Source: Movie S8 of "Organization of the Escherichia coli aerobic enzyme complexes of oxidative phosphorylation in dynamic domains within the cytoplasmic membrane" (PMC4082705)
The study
The authors fuse fluorescent proteins to enzyme complexes of aerobic oxidative phosphorylation, at their own chromosomal genes to avoid overproduction, and use fluorescence microscopy to study where the complexes are in the cytoplasmic membrane of living cells and whether they move.

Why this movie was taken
It is one of four photobleaching (FRAP) movies, one per labelled complex. If the numbering is right, the strain is BW25113 atpB-egfp, in which eGFP marks the FoF1 ATP-synthase; brightness reports the labelled complex. Live cells grown in minimal medium at 30°C are filmed by TIRF microscopy, which favours signal near the coverslip. A short 405 nm laser pulse is aimed at part of the cell. Single greyscale panel, 52 frames, with a white bar (1 µm in the paper's figures; not stated for the movie). No clock is printed; the frame interval and moment of the pulse are not given.

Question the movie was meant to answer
How is the fluorescence distributed in the cell, and what happens to it, inside and outside the bleached area, after the laser pulse?

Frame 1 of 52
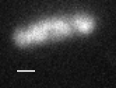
The FoF1 ATP synthases of a living E. coli cell are spread along most of its envelope, but unevenly, if this is the atpB-egfp strain. AtpB is subunit a of the membrane-embedded Fo motor: protons driven inward by the respiratory chain's proton-motive force pass through it and turn the c-ring, and that rotation drives ATP synthesis in F1 on the cytoplasmic side. Because the fusion sits at its own chromosomal gene, brightness should reflect near-natural amounts of the complex.

Here the complexes form broad, merging zones of higher density along the rod, with a dimmer end at the far pole and no sharply isolated spots. Some of this unevenness could come from how closely each membrane region lies to the coverslip, since TIRF favours the nearest membrane. A dim gap separates the rod from a compact, bright unit at its other end. This may be a constricting division site, but the unequal lengths make an abutting or tilted neighbour just as plausible.

No region looks clearly bleached, so this is probably the state before the pulse. Bleaching part of the cell will test mobility: diffusing complexes should refill the dark area while the unbleached membrane dims, whereas immobile ones should leave a lasting gap. Exchange across the constriction would show whether the membranes are continuous.

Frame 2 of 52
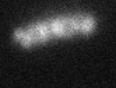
The ATP synthases seem to be rearranging within the membrane even without a bleach pulse. The cell keeps its position and outline, but the dense zones have shifted: the end unit has lost its bright core, the broad zone in the other half has thinned into a narrower patch, a compact patch now stands near mid-cell, and the far pole has gained signal relative to its surroundings. Lateral diffusion of complexes, singly or in loose clusters, would probably do this. A slight tilt of the cell in the evanescent field could add to it, and one interval cannot separate the two.

The gap I read as a possible constriction or neighbouring cell has largely filled, so it was more likely a temporarily complex-poor stretch of one continuous rod.

Signal is modestly lower overall, perhaps from imaging light, but no region has been selectively darkened, so the pulse has probably not yet struck.

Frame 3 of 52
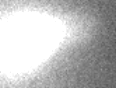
The ATP synthases in the far-pole half of the cell are now taking the 405 nm pulse, which is probably destroying their eGFP chromophores while leaving most of the enzymes in the membrane. The saturated glare is centred on that half and spreads well beyond the cell outline, so it is mainly laser light, perhaps with some excited fluorescence, and not a surge of complexes. The first two frames were therefore the pre-bleach state, as suspected.

The glare reaches just past the mid-cell patch, but the bleached zone may be smaller because the detector is saturated. The opposite half remains faintly visible above the haze, so it probably keeps much of its label and can serve as the reservoir for recovery. Any complexes crossing the beam's edge during the pulse would blur the bleach boundary. This frame cannot show how much label was lost; the next ones should.

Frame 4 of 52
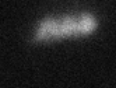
The ATP synthases at the far pole have lost nearly all their fluorescent label, while those in the rest of the cell still shine: the pulse is over and has split one population into a dark and a visible pool. The dark enzymes are probably still in the membrane, and presumably working, with only their eGFP destroyed. Signal fades gradually toward the bleached pole, where only a faint haze remains, and is strongest at the opposite end.

That slope could come from the beam's soft edge, from labelled complexes already drifting inward, or from both. The mid-cell region, which lay within the glare, still carries label, so the effective bleach was smaller than the glare, unless some complexes refilled it before this frame.

The surviving complexes again form three merging dense zones, so the pulse did not simply leave an even layer. Recovery of the pole is not yet evident; this is the starting point for measuring it.

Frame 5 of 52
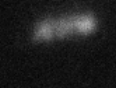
The surviving labelled ATP synthases are still redistributing within the unbleached part of the cell, but none has visibly entered the bleached membrane. The edge of the labelled zone has stayed where it was to within about 0.1 µm (taking the bar as 1 µm), and the outer membrane toward that pole is no brighter. Just behind this edge a patch now stands out, mainly because the membrane around it dimmed more. Mid-cell has lost most, while the unbleached end remains the brightest region.

Simple diffusion down the bleach gradient should smooth the signal, whereas a trough has opened between two brighter zones. Complexes are therefore probably grouped unevenly, with the zones shifting as they did before the pulse. A small tilt of the cell in the evanescent field could add to this.

Total signal has fallen by about a fifth. An unpulsed cell of this strain, probably from the same recording, lost less than a tenth, so imaging light is unlikely to be the whole cause. Labelled complexes exchanging with bleached ones on membrane farther from the coverslip, a reversible effect of the pulse on eGFP, or tilt could contribute. Mid-cell's loss therefore cannot be counted as export to the pole.

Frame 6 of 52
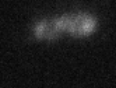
The labelled ATP synthases are still regrouping within the membrane, and this interval makes a simple shift of the whole cell a weaker explanation. The centre of the patch bordering the bleached area now lies about 0.3 µm nearer the bleached pole, while the brightest zone at the unbleached end has stayed in place. A sideways shift of the cell would have carried both the same way. However, the patch dimmed on its inner side without brightening ahead, so its shift reflects local loss more than a group of complexes advancing as a unit. Redistribution of the complexes fits, although tilt in the evanescent field could still alter their relative brightness.

The mid-cell trough has not persisted: a patch now lies there along one flank, and the dim stretch has moved between it and the patch near the bleached pole. That argues against a fixed barrier at mid-cell.

The unbleached end has dimmed, as expected if its complexes are spreading out, and faster than an unpulsed cell of this strain over the same frames, so imaging light alone is a poor explanation. The labelled edge has not advanced and the outermost pole remains dark, so there is still no net recovery.

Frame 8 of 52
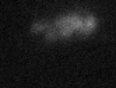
The labelled ATP synthases are still being reshuffled, and the bleached half has lost label and not gained it: its signal relative to the other half has fallen from nearly a half to under a third. The patch bordering the bleached area faded first, while label gathered at the unbleached end. That end then thinned as a broad dense zone built up between mid-cell and the unbleached half, leaving a small bright patch at the unbleached pole. Such back-and-forth shifts are hard to explain as a smooth flow down the bleach gradient. Complexes diffusing in loose, short-lived groups would fit better, though rocking of the cell in the evanescent field could also change which membrane looks bright.

What remains near the bleached area is a faint, elongated patch along one flank and a weak one along the opposite flank. The edge of visible label has drawn back from the bleached pole by a few tenths of a micrometre, so these complexes have not clearly spread into the dark membrane. The total also fell while an unpulsed cell of this strain hardly dimmed, so imaging light is not the main reason. Exchange with bleached complexes or tilt of that half away from the coverslip would fit. The earlier patch at this border was not a stable step in recovery, and the outermost pole remains dark.

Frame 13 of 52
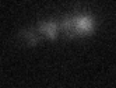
Labelled ATP synthases now appear to be entering the bleached pole, the first convincing sign of recovery there. A faint patch emerged in the previously dark outer membrane, detached from the main labelled zone, then became broader and more diffuse. It has persisted over several frames, so it is more than flicker.

Lateral diffusion from the unbleached membrane is the likeliest source. The intervening gap suggests that complexes arrived unevenly, perhaps in loose groups or along membrane farther from the coverslip. Tilt of that pole into the evanescent field, or eGFP returning from a reversible dark state, could contribute.

Recovery is far from complete, and the remaining label has not evened out. The broad mid-cell zone broke up as complexes concentrated near the unbleached pole, and a second patch formed on the bleached side of mid-cell, with dimmer membrane between them. Mobile complexes thus seem to keep regrouping even as some spread into the bleached area.

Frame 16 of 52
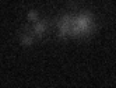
Labelled ATP synthases are now spread through the bleached half, and the two poles of the cell are becoming more alike, mainly because the unbleached one is dimming. The isolated patch of the previous note first joined the neighbouring patch in a continuous haze, then in a band running almost to the bleached pole, which argues against a lasting barrier to movement. Over the same interval, the dense zone at the unbleached pole split, merged and lost about a third of its signal.

The outer part of the bleached half kept its faint label while the cell as a whole lost about 30%, which suggests continued supply of complexes to it. The rest of that half dimmed along with the unbleached side. An unpulsed cell of this strain lost only about a tenth over these frames, so imaging light explains just part of the loss. Mixing with bleached complexes or movement within the evanescent field may account for the rest.

The mixing is not smooth: the band has since broken into separate patches, and a dim stretch has reopened near mid-cell. Complexes therefore probably still move in loose, changing groups, although with fewer labelled, chance clustering matters more. A new spot beside the bleached half lies clearly outside the earlier cell outline and appears only now, so I would not count it as recovery.

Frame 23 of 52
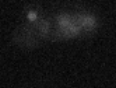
Labelled ATP synthases reached their highest level yet in the once-dark outer membrane during this interval, then partly thinned out again. Just before the present frame that quarter of the cell was three to four times brighter than at its darkest, though still under a fifth of its level before the pulse. Total signal hardly changed across these frames, so this gain is more than uneven fading. Complexes entering from the rest of the cell are the likeliest source.

Redistribution continues within both halves. In the unbleached half, label left the pole and gathered closer to mid-cell, then spread into an oblique band and finally a bent zone reaching the pole again. In the bleached half, a continuous band gave way to a weak patch and then a diffuse haze. The bleached half now holds about half the signal of the other, no more than at the start of the interval, so exchange is not steadily levelling them. Lateral diffusion, probably in loose groups, fits these reversals, though a rocking cell could mimic some.

The spot beside the cell brightened, stayed compact and did not move. It is probably a particle at the coverslip, although an immobile cluster cannot be excluded. Its steadiness argues against stage drift as the cause of the shifting zones.

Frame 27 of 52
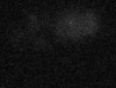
The labelled ATP synthases have become too blurred to show cleanly how they are exchanging, because the cell seems to have left best focus or the depth of the evanescent field has changed. The unbleached half looks about a third wider than before, and the bent dense zone within it dissolved into a broad haze. An unpulsed cell of this strain, probably from the same recording, also broadens from about the same frame. A shared optical change is therefore likelier than dispersal of the loose groups.

Signal fell throughout the cell by nearly half, more than in the unpulsed cell, so part of this drop is probably optical and part lost eGFP. Label lingered in a faint bridge along one flank of mid-cell into the bleached half, consistent with complexes still diffusing along continuous membrane, but it then faded. Most of what remains is again in the unbleached half, with weak but real signal toward the bleached pole, so the recovery there is for now mostly out of sight.

This need not mean that complexes left the pole: if that half lifted slightly or its patches blurred, it would dim first. The spot beside the cell also broadened slightly and faded almost to nothing. It is no longer the steady reference I took it for, though bleaching of a fluorescent particle or cluster would also explain its loss.

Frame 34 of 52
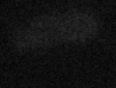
The labelled ATP synthases are now spread along almost the whole rod, with the bleached half only slightly dimmer than the other. This frame and the one before it show the most even distribution since the pulse, which fits mobile complexes mixing along continuous membrane. The recovery that had gone out of sight is visible again.

The path there was uneven. A compact patch, then a pair, formed along one flank of the bleached half and dispersed into a haze. That half then went almost dark, before a diffuse patch appeared nearer the opposite flank. Within two frames of its low point the bleached half had brightened about threefold and matched the other, and finally both faded. The unbleached half dimmed only part of the way through, and the total rose by about 30% during the recovery. Exchange between the halves cannot be the whole story: label must also have come into view, through the cell seesawing in the evanescent field or complexes moving round from membrane farther from the coverslip.

The short-lived patches are probably small groups, or chance clustering of the few complexes still labelled. The cell also looks wider and softer than in the early frames, so part of the evenness is probably blur and not mixing.

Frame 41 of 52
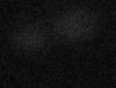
The labelled ATP synthases now occupy both halves of the cell at nearly similar density, so the recovery of the bleached half has held even though few complexes remain labelled. It was not a steady approach: label first favoured the unbleached half again, leaving only a weak patch on the bleached side of mid-cell. The bleached half then regained a broad zone, which reached toward its pole and persisted, changing shape, to the present frame. Overall signal fell little, so imaging light alone does not explain the near-balance. Complexes that diffuse and mix along a shared membrane probably do.

The mid-cell membrane has twice become dim, leaving two separate zones, with a faint continuous band between those times. A sealed septum would not readily allow that bridge, though blur could fake it at this signal level. The recurring gap might reflect an early constriction or membrane lying farther from the coverslip, but chance regrouping of sparse label remains just as plausible.

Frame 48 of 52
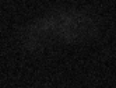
The labelled ATP synthases can still occupy the membrane at mid-cell, which was the dim gap at the start of this interval and is now among the brightest parts of the rod. As the two separate zones weakened, a faint band bridged them. Label then lay in patches and next almost evenly from pole to pole, before a broad patch gathered at mid-cell and loosened into the present haze.

A sealed septum, or membrane held permanently away from the coverslip, would not readily allow this, so the recurring gap now looks more like changing distribution than early constriction, which I had left open. Mobile complexes mixing along one membrane remain the best explanation, although rocking in the evanescent field could shift the bright region.

The signal has fallen by about 40%, probably in part through imaging light, and is faint but still clearly above the empty field around the cell. The mid-cell patch was about twice as bright as the membrane beside it, so it is not detector noise. It may still be chance clustering of a few labelled complexes, and these frames neither add to nor undo the recovery.

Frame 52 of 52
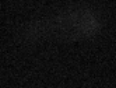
The few ATP synthases that still fluoresce keep shifting along the membrane to the end of the movie, with no settled pattern. The mid-cell haze gave way to patches in the bleached half, which for one frame was slightly brighter than the other. Two broad zones of similar strength followed, with slightly dimmer membrane between them. The bleached half then faded, leaving most of the visible label near the unbleached pole. Mobile complexes would do this, but with so few labelled, chance clustering, focus or rocking in the evanescent field could too. The returning mid-cell dip is as transient as before, so it still gives no support for a septum.

This final lopsidedness does not overturn the recovery, because similar imbalances have reversed before, and an unpulsed cell of this strain shows comparable swings between its halves. Taken together, the movie favours ATP synthases that move laterally and partly repopulate the bleached membrane, unevenly and perhaps in loose groups. Imaging light has probably destroyed much of the remaining eGFP, though the cell ends at about a tenth of its brightness just after the pulse, against about a fifth in the unpulsed cell. The darkening need not mean loss of the enzymes, and the final extent of mixing stays unmeasured.

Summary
FoF1 ATP synthase sits in the cytoplasmic membrane, where protons flowing inward through Fo turn the rotor that drives ATP synthesis in F1. If this is the atpB-egfp strain, brightness reports fluorescent synthases near the coverslip, not their activity. No clock is given, so times are frame numbers.

In frames 1–2 the complexes occupied most of the rod in broad, uneven zones that shifted between frames. The pulse struck in frame 3, and by frame 4 the far pole had lost nearly all its label while the other half still shone. Through frames 5–8 the remaining zones regrouped and dimmed, with no gain in the bleached part. Label appeared at the bleached pole from about frame 10, spread through that half by frame 16 and was strongest in its outer part at frame 22. From about frame 25 the cell looked wider and blurred, and the bleached half nearly vanished in frames 27 and 31. Label then lay along nearly the whole rod in frames 33–34 and in both halves in frame 41. By frame 52 only a faint, lopsided haze remained. The enzymes themselves need not have been lost.

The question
The movie answers this partly. Before the pulse, fluorescence ran along the rod in merging zones, not an even coat or sharply isolated spots. The pulse cut the outer quarter at the bleached pole to about a tenth of its brightness, and it fell to about a twentieth by frames 7–8. It then rose three- to fourfold by frame 22 with no rise in total signal. The bleached half held about 0.3 of the other's signal in frames 7–11, 0.5 in frames 12–23 and 0.75 in frames 35–48. This favours ATP synthases that diffuse laterally along continuous membrane.

Recovery was faint and fluctuating. The whole cell fell to 55% of its first post-pulse brightness by frame 8 and to about 10% by the end. An unpulsed cell of the same strain (the paper's Movie S4, probably the same recording) kept about 90% and 20%. Imaging light therefore does not explain all the loss, and recovery rate, true extent and any immobile fraction cannot be read from this single cell. Near-equal halves late on may partly reflect blur.

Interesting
1. Dense zones changed shape and position within single frame intervals, even before the pulse, and the unpulsed cell did the same. Complexes may travel in loose, short-lived groups; moderately sure, since rocking in the evanescent field could mimic this. Other work finds cytochrome bd in mobile E. coli membrane domains of about 100 nm, and other respiratory complexes in similar separate domains (PMC4276291). Imaging fixed cells, or a membrane dye in a second colour, would separate movement of complexes from rocking.

2. The first label at the bleached pole (frame 10) was a patch detached from the main zone. Complexes may have arrived in groups or along membrane farther from the coverslip, or some eGFP may have returned from a reversible dark state, a known FRAP artefact (PMC4169462); low confidence. Bleaching whole cells would expose reversible recovery, and single-molecule tracking would show how complexes arrive.

3. In frames 5–8 the pulsed cell dimmed far more than the unpulsed one without its bleached pole gaining. Labelled complexes may have exchanged with bleached ones on membrane out of view, the pulse may have put some eGFP into a changing photostate, or the cell may have tilted; low confidence. Imaging the whole cell depth after the pulse would tell.

4. A dim stretch near mid-cell repeatedly opened and refilled (notably frames 34–52). It could be chance regrouping of sparse label or, less likely, membrane domains that briefly exclude the synthase; low confidence. A sealed septum seems unlikely. Co-imaging FtsZ and a membrane dye, with brighter label, would test these.

